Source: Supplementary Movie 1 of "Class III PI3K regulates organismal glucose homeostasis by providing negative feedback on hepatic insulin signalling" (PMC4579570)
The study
The authors deplete Vps15, the regulatory subunit of the class III PI3K complex (the lipid kinase that makes PI3P on intracellular membranes), in mouse liver cells and in mouse liver, and test what this does to the insulin receptor, its signalling and glucose metabolism.

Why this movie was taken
To follow the insulin receptor in living cells. Mouse hepatoma Hepa1.6 cells were transduced with adenovirus carrying a short hairpin RNA, transfected 24 h later with human insulin receptor β subunit tagged with RFP (IRβ-RFP), and imaged 24 h after that. Left panel, labelled shSCR: scrambled control hairpin. Right panel, labelled shVps15: hairpin against Vps15. The grey signal is IRβ-RFP in both panels; bright means more tagged receptor. Spinning disk confocal, 60x objective; the methods give one image every 5 s for 240 s. No clock or scale bar is visible in the frames supplied, and no insulin addition during filming is mentioned.

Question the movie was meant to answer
Where is the tagged insulin receptor in control and Vps15-depleted cells, and how do the endosomes carrying it look and move in each?

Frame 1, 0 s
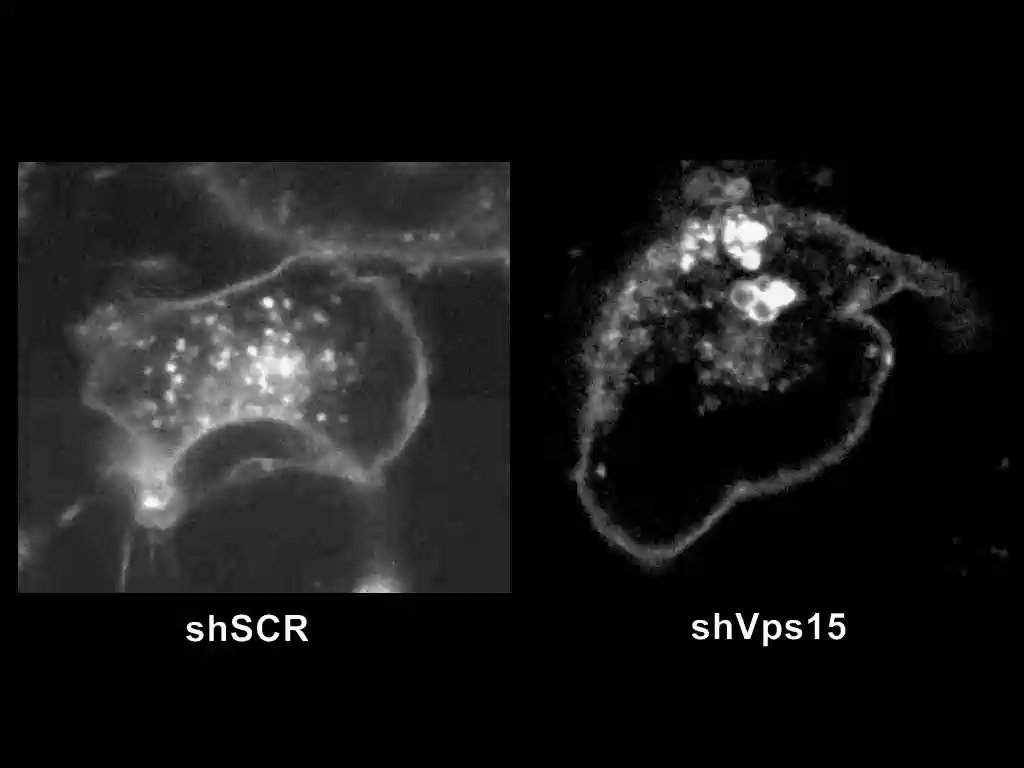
The insulin receptor in these hepatoma cells cycles between the plasma membrane, where it binds insulin, and endosomes, which either return it to the surface or send it to lysosomes for degradation. From other work, Vps15 is needed for the stability and activity of the lipid kinase Vps34 (PMC6451001). The PI3P they make on endosomes recruits proteins that tether and fuse early endosomes, such as EEA1, and proteins that sort cargo. The experiment asks what happens to receptor traffic when that supply is cut.

In the control cell, IRβ-RFP marks the cell edge and many small, separate puncta, scattered through the cytoplasm and crowded centrally. These are probably endosomes, with the central haze perhaps including Golgi or recycling compartments.

The Vps15-depleted cell also carries receptor at its edge, so delivery to the surface is not abolished. Inside, however, much of its receptor sits in two clusters of enlarged compartments. Two neighbours in the inner cluster each show a bright rim around a dark lumen, about twice as wide as a control punctum if both panels share a scale, as expected if receptor stays on the limiting membrane of swollen endosomes. A hazy pool beside this cluster, perhaps Golgi or recycling membrane, and small puncta along the flank remain too. Impaired sorting or maturation could produce the swelling, though overexpression may contribute. The large receptor-free area probably includes the nucleus. Display contrast seems to differ, so receptor amounts cannot be compared, and movement is still unknown.

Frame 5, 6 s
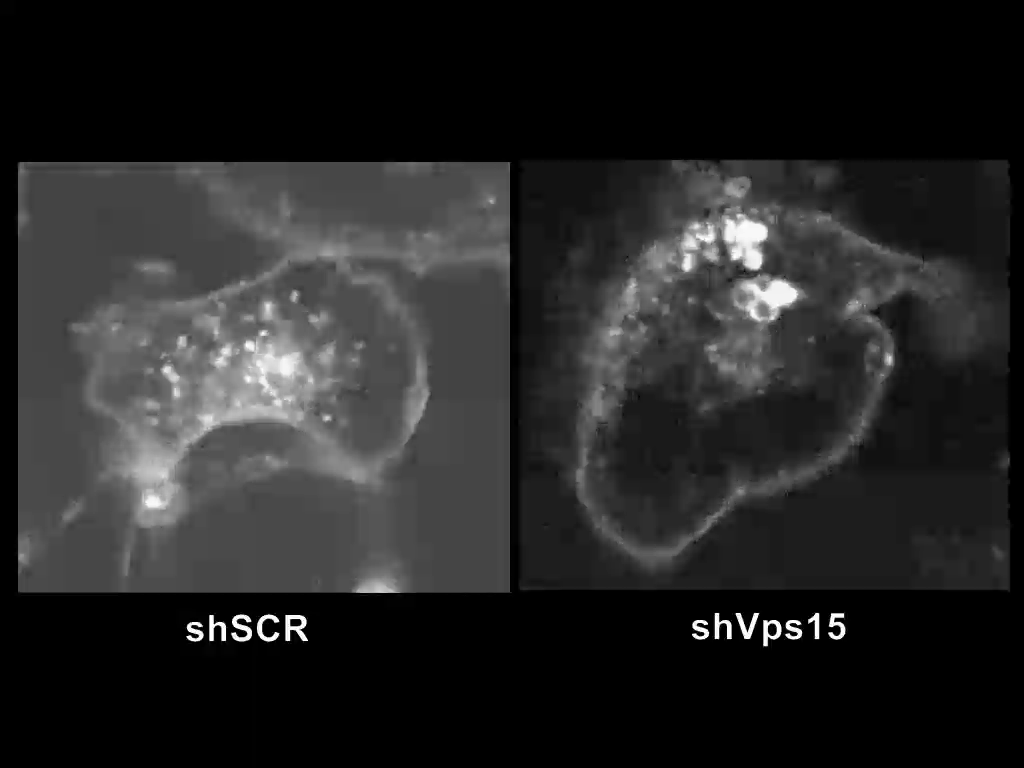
The control cell is moving its receptor-carrying endosomes on a scale of seconds. Many small puncta have changed place or grouping, especially away from the crowded centre, while the cell edge stays put, so the cell itself has not shifted. Motor transport along microtubules probably drives this, but with only about one imaging interval between views, individual puncta cannot be paired reliably, and some may simply have left the focal plane.

In the Vps15-depleted cell, the swollen, rimmed compartments hold their positions and shape. Their size and clustering probably make them hard for motors to haul, though six seconds is too short to call them immobile. Smaller carriers beside them do rearrange, and a punctum just inside the cell edge has faded or left focus, so movement is not lost altogether. The overall brightening of this panel is a display change, not added receptor.

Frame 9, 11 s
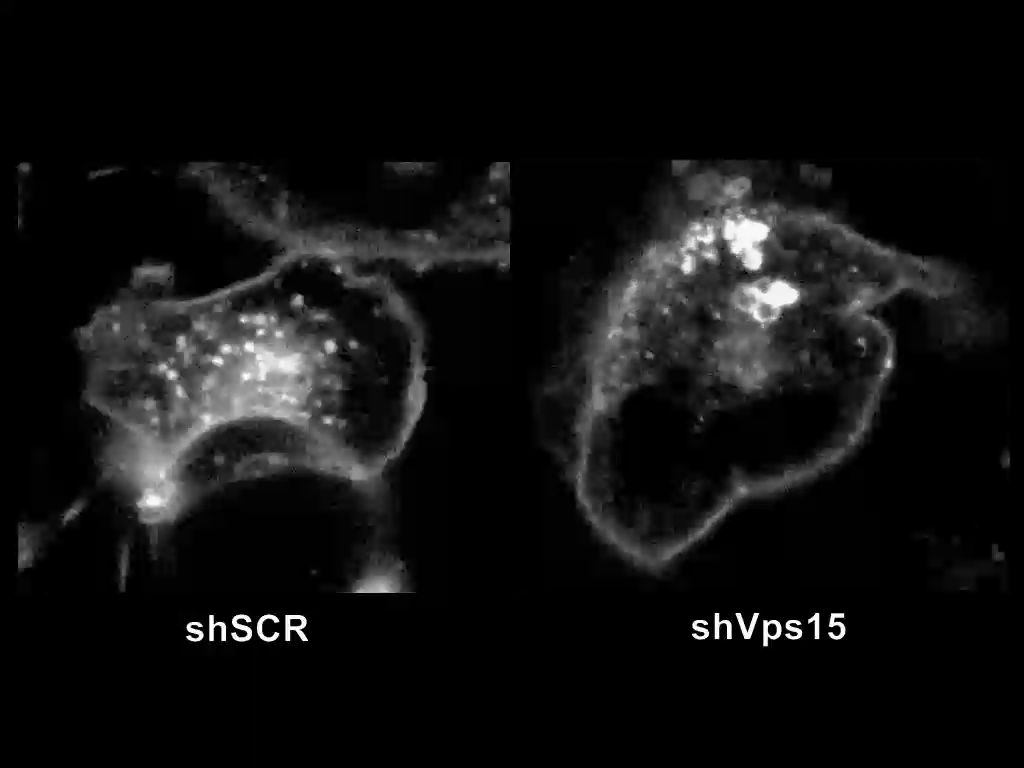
The control cell keeps redistributing its receptor-carrying endosomes. Puncta between the central cluster and the receptor-free zone, probably the nucleus, have regrouped, while the cell edge holds still. Small endosomes shuttling on microtubules would explain this, as would some passing through the focal plane. The central receptor pool stays put, as a Golgi or recycling region would. The darker background is a display change, so receptor has not been lost.

In the Vps15-depleted cell, the swollen compartments again keep their places and arrangement, including the rimmed ones, and none visibly fuses, splits or disperses. That strengthens the case for slow movement, though 11 s is still short. Beside them, small carriers remain dynamic: distinct puncta now lie at and just inside the concave edge, where a blurred loop lay before. An earlier loss of a punctum near the edge could therefore be a focus change. Depletion seems to leave small-carrier movement possible while much receptor stays in the enlarged compartments.

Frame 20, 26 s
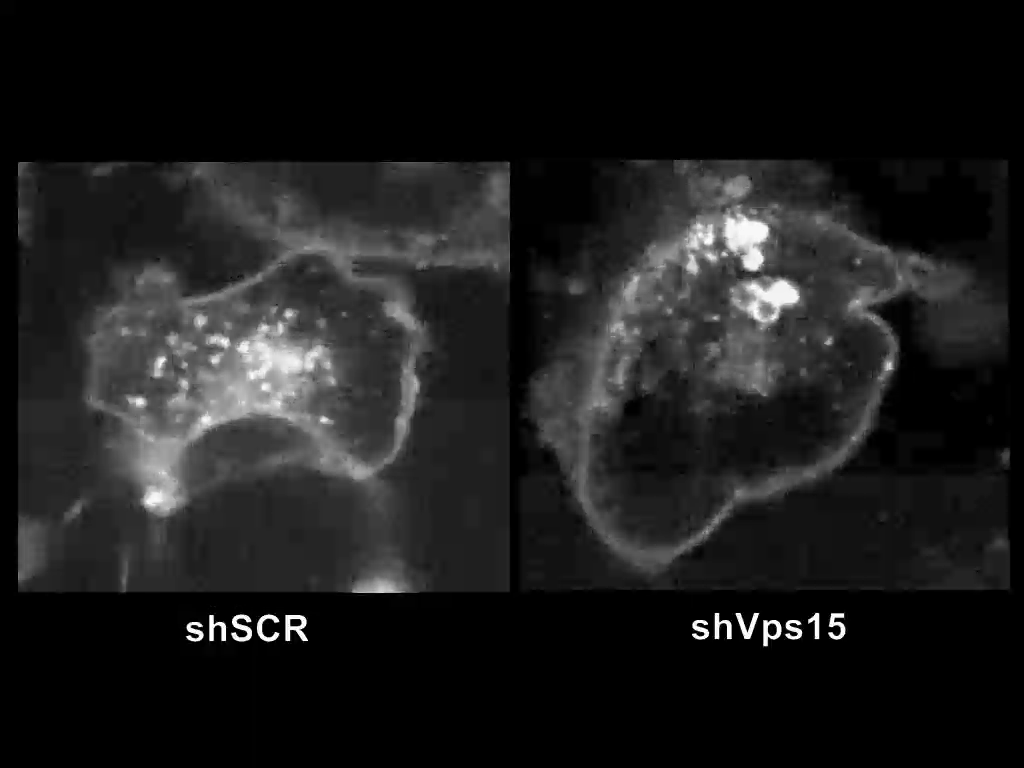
The control cell keeps its receptor-carrying endosomes in rapid turnover of position. The separate puncta beside the receptor-free zone leave that spot within one imaging step, while others gather above the central pool and in short groups on the opposite side. Motor-driven transport probably dominates, but focus changes remain possible, and touching puncta cannot be told from fusing ones. Its plasma membrane is not still either. The margin beyond the receptor-free zone becomes kinked and locally thicker, and on the opposite shoulder a patch of receptor-bearing membrane outside the edge joins the cell as a small lobe, probably by ruffling or lamellipodial protrusion.

In the Vps15-depleted cell, the rimmed compartments hold their place and outline across several imaging steps, with only minor changes in the outer cluster. This strengthens the contrast in mobility, probably reflecting size, crowding or tethering. Small carriers still rearrange: the loop inside the concave edge vanishes, and puncta appear deeper in the cytoplasm, though a direct path cannot be traced. Along the outer flank a faint receptor-bearing sheet spreads beyond the bright edge, probably a thin protrusion, so depletion has not stopped surface remodelling. The greyer receptor-free areas reflect raised background, not receptor entry.

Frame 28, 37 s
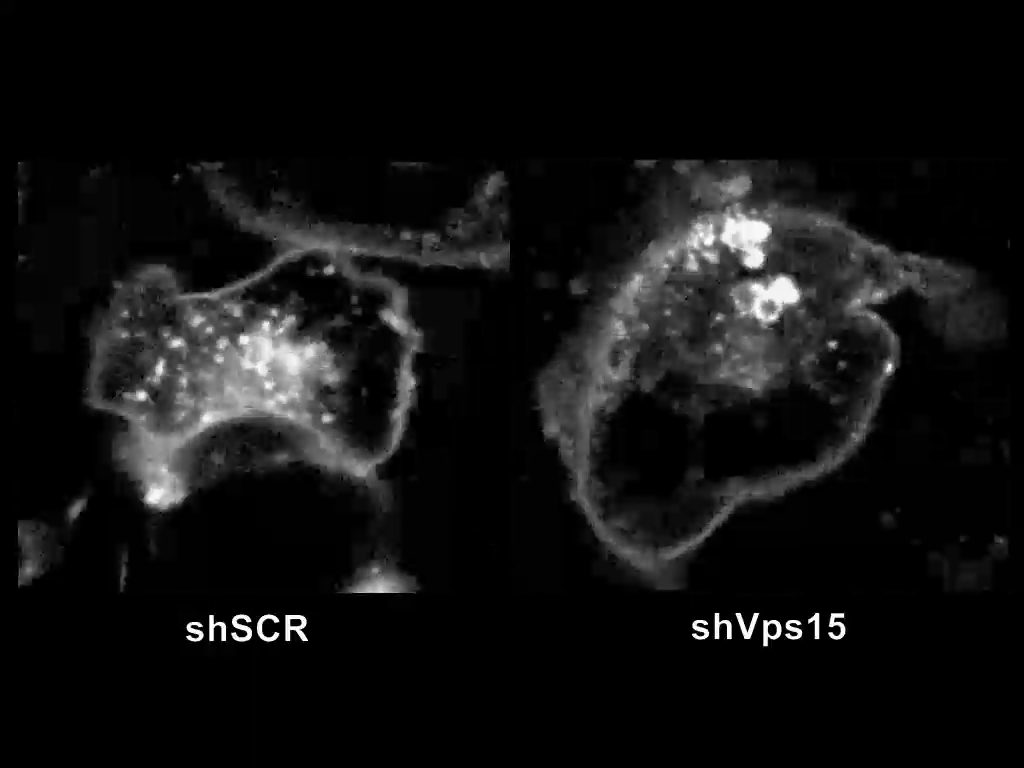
The control cell appears to move its receptor-carrying endosomes in two modes. Some endosomes hold nearly still over these 11 s, including the elongated one on the side away from the receptor-free zone and one near the concave margin, while a short chain beside the central pool breaks up within one imaging step and new puncta appear elsewhere, one just inside the upper edge. Endosomes in other cells typically alternate motor-driven runs with pauses or tethering, which probably applies here, though loss of focus could also remove puncta. This refines the earlier picture of uniformly rapid turnover. The lobe on the shoulder becomes rounder and continuous with the cell body, so the cell is extending membrane there.

In the Vps15-depleted cell, the large compartments still stay in place. Within the inner cluster, one rim now encloses a clearer dark lumen while its neighbour dims, probably through slight rotation or focus rather than fusion. Small puncta inside the concave edge shift modestly, and a receptor-rich spot on the plasma membrane nearby stays fixed. The thin sheet along the outer flank remains extended. A faint strand of signal now divides the receptor-free area in two, as cytoplasm between two nuclei or between a nucleus and a vacuole would. Most changes in cytoplasmic haze follow display contrast, so they do not indicate receptor loss or gain.

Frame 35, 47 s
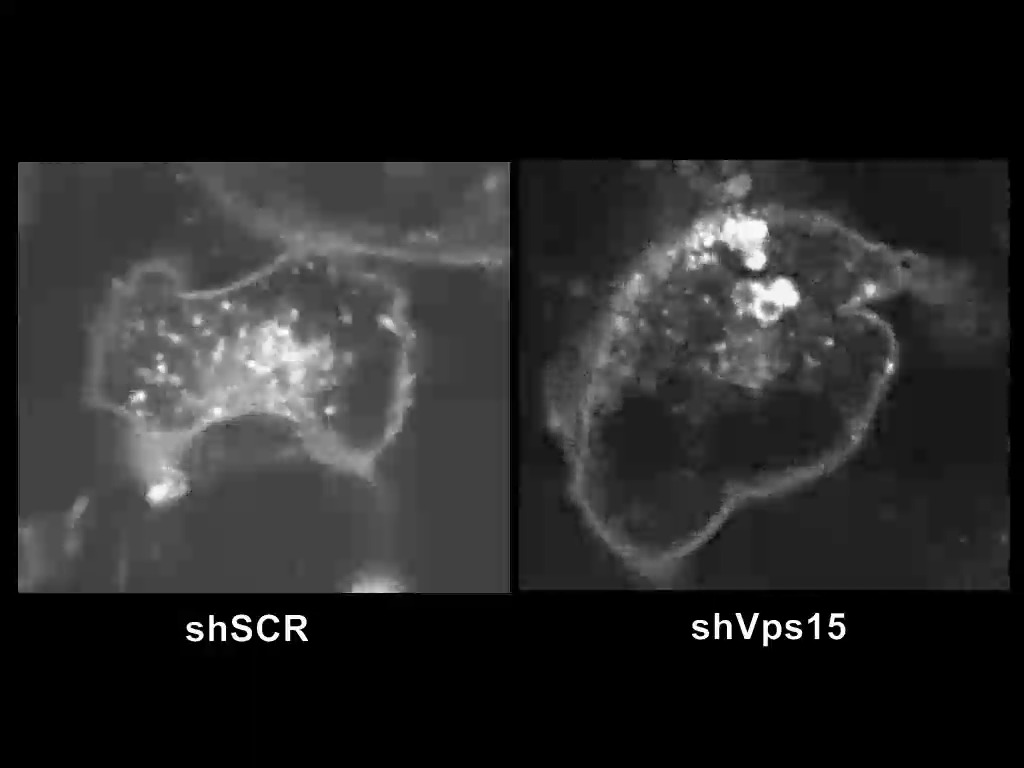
The control cell again shows two kinds of endosome behaviour side by side. The endosome near the concave margin stays almost in place across both imaging steps, which supports tethering or a pause. Within the neighbouring central pool, a ring-like group of puncta breaks up in the first step and the puncta regroup in the second. The punctum under the upper edge becomes a short streak and then fades, through movement, membrane tubulation or loss of focus. The lobe on the shoulder gains a receptor-lined rim, so it is now a full extension of the plasma membrane. The grey wash over this panel is a display change, not receptor release.

In the Vps15-depleted cell, the swollen compartments remain anchored, and the prominent rim keeps its dark lumen without visible fusion or collapse. The smaller compartments at the flank side of the outer cluster dim and regroup, so anchoring is strongest for the largest ones. Depletion has not frozen the smaller carriers either: a bright receptor punctum appears at the membrane cleft in the last step, and puncta inside the concave edge shift slightly. The newcomer could be a carrier arriving, a newly internalised endosome or one entering focus; no path is visible. The sheet along the outer flank has begun to withdraw, while the fixed spot on the plasma membrane nearby the concave edge persists.

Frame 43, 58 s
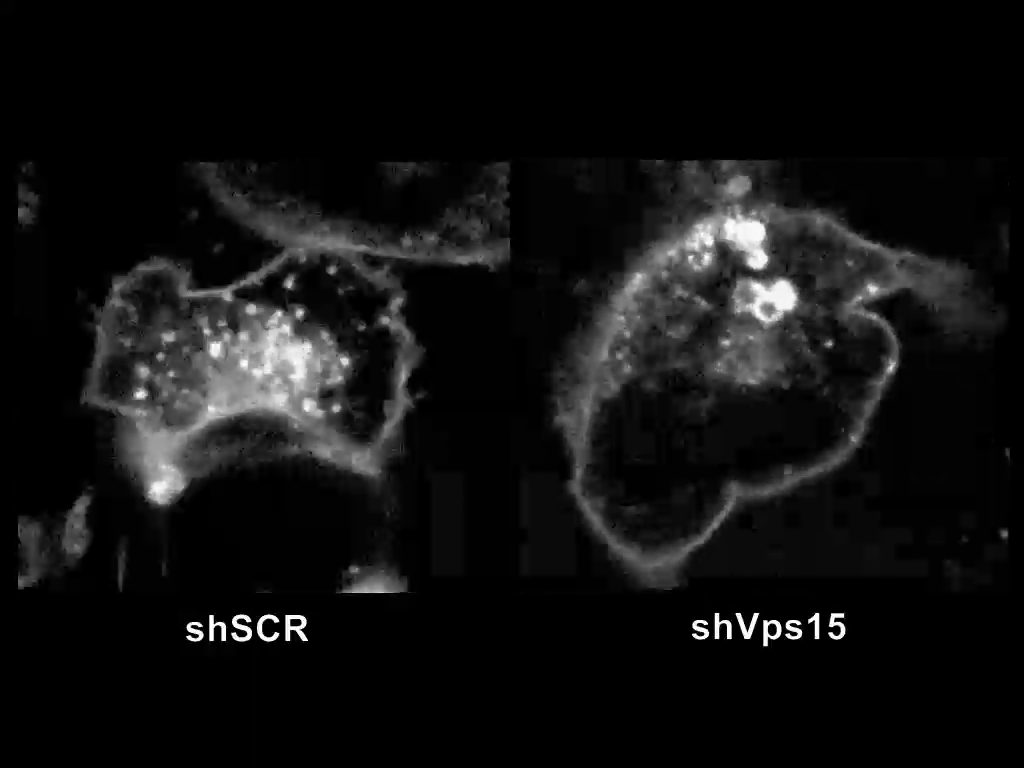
The control cell keeps its receptor in many small, separate endosomes, and part of its central pool now resolves into round puncta on the side facing the receptor-free zone. The long-lived endosome near the concave margin stays almost in place but gains a bright neighbour in the last step, while the elongated body by the far membrane breaks into smaller spots or leaves focus. This fits pauses mixed with motor-driven runs. Because the picture sharpens abruptly in that step, some regrouping may have happened earlier, and the ring, chain and streak shapes noted before may partly have been blurred puncta. Below the cell, a thin rod that lay between its lower lobe and a neighbouring body thickens into a spindle, as membrane collecting on a tether or retraction fibre would.

The Vps15-depleted cell holds the largest compartments in place, and the prominent rim keeps its dark lumen without visible fusion or fission. At the flank side of the outer cluster the smaller compartments now form a rounded group of separate spots, so these do rearrange. The punctum at the membrane cleft persists across both imaging steps, which favours a paused or tethered carrier over one passing through focus. Nearby small puncta dim or regroup, so limited small-carrier movement probably continues. The flank sheet has largely withdrawn.

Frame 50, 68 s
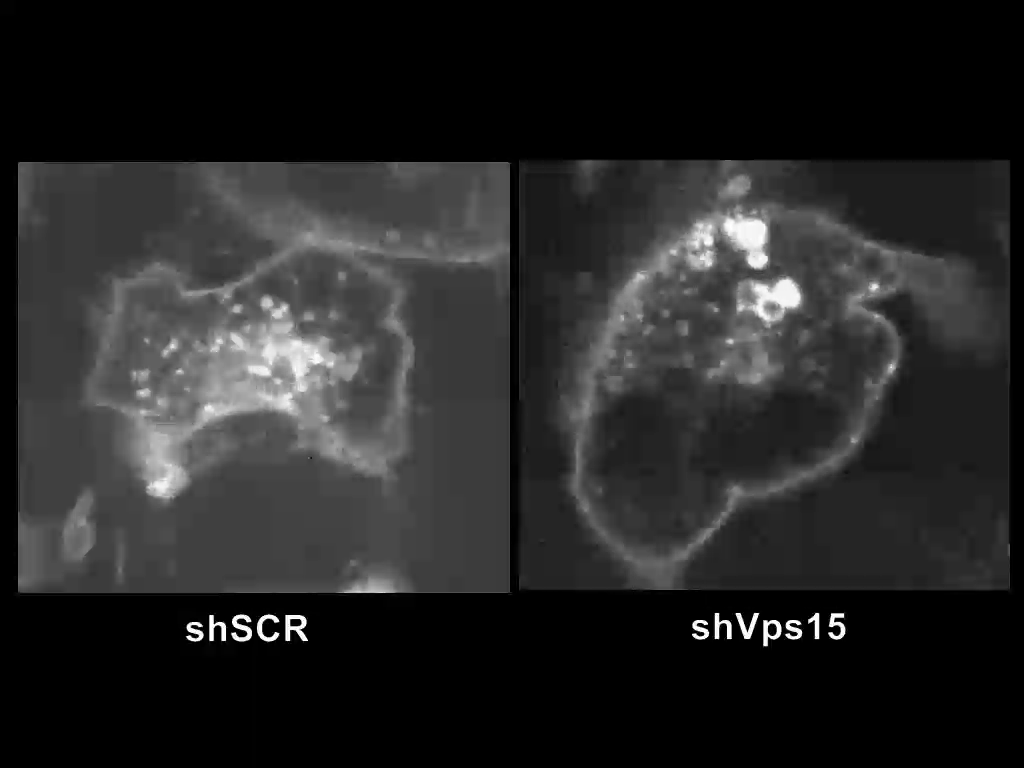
The control cell ends a long pause: the endosome that had stayed near the concave margin leaves its place, together with its recent neighbour, within one imaging step. Loss of both at once fits motor-driven departure, though a local focus change is also possible, and no path links them to the short, elongated bodies that appear in the central pool in the same step. There, receptor-rich puncta now surround a dim gap that lasts through the next step, perhaps around an unlabelled organelle, so the ring shapes I earlier put down partly to blur may be real groupings. A pair of endosomes on the side away from the receptor-free zone stays nearly in place, so pausing remains selective.

The Vps15-depleted cell keeps both swollen clusters in place, with the dark lumen still enclosed. The cleft punctum also persists, while a small punctum deeper in the cytoplasm disappears and others become distinct along the opposite margin. Small carriers probably still move, but sharper display may exaggerate this.

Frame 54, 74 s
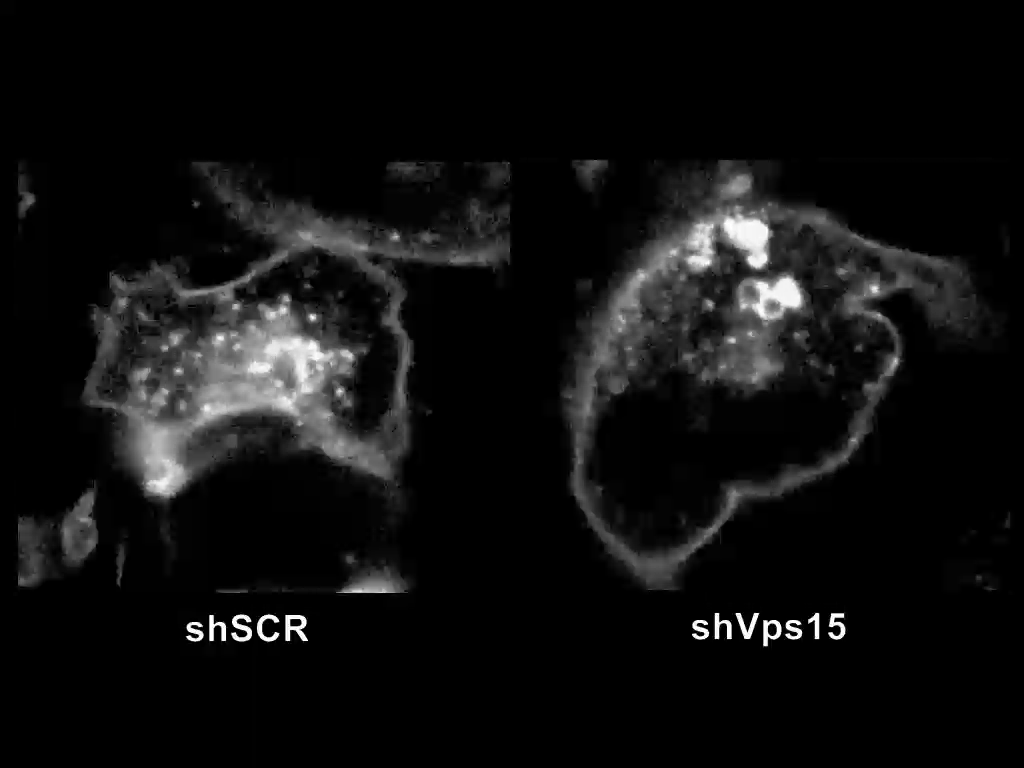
In the Vps15-depleted cell, receptor lies around at least two adjoining swollen compartments. The neighbour that had dimmed beside the prominent rim again shows its own dark lumen, and a bright boundary still separates the two, so I see no fusion. Contrast or focus probably revealed this lumen rather than sudden swelling. In other cells, PI3P is also the substrate from which PIKfyve makes PI(3,5)P2 (PMC8816382), and losing that product swells endolysosomes, so its shortage could contribute here. The largest compartments hold position, and the cleft punctum persists, though dimmer.

The control cell redistributes small endosomes within this single imaging step. The paired puncta on the side away from the receptor-free zone give way to a different group, and puncta become distinct between the central pool and that zone. Motor transport probably contributes, but the strongly darkened background may also unmask puncta. The central dim gap and the elongated body beside it persist, supporting a real, slower grouping. At the shoulder, the smooth rim of the lobe becomes ragged and spiky in the same step, so that extension is probably collapsing into ruffles.

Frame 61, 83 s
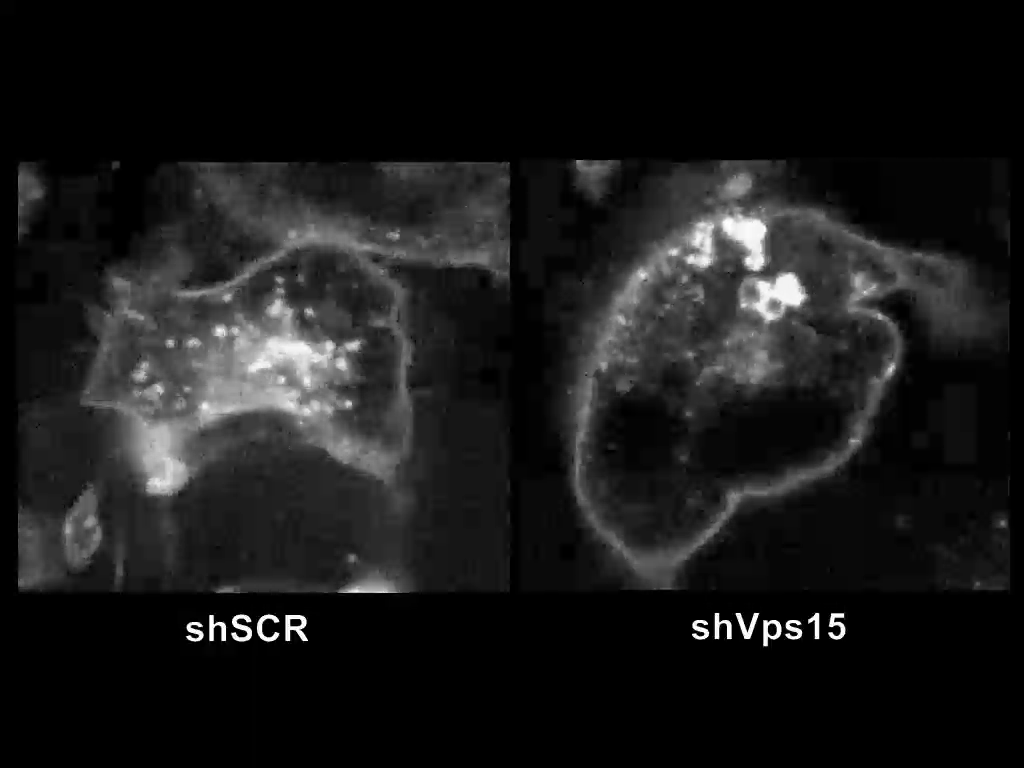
The control cell keeps sending receptor-carrying endosomes along the border between its central pool and the receptor-free zone. A bright punctum first stands out at that border, and by the next step it is elongated, with a second below it and a short row of puncta near the concave margin. Motor-driven transport fits this step-by-step regrouping, although focus could contribute and no path links the groups. The central dim gap shrinks and is then largely obscured by puncta, so the grouping I called slower lasts only several imaging steps. The plasma membrane nearby stays in place.

The Vps15-depleted cell holds its largest compartments, and the two adjoining lumens remain separated by a bright boundary, again without visible fusion. At the membrane cleft, the long-paused punctum gives way within one imaging step to a broader cup of receptor around a dimmer centre. An endosome swelling there, a macropinocytic cup or a membrane fold entering focus would each look like this. Faint signal also becomes distinct along the strand across the receptor-free area, which supports a band of cytoplasm there rather than one large nucleus.

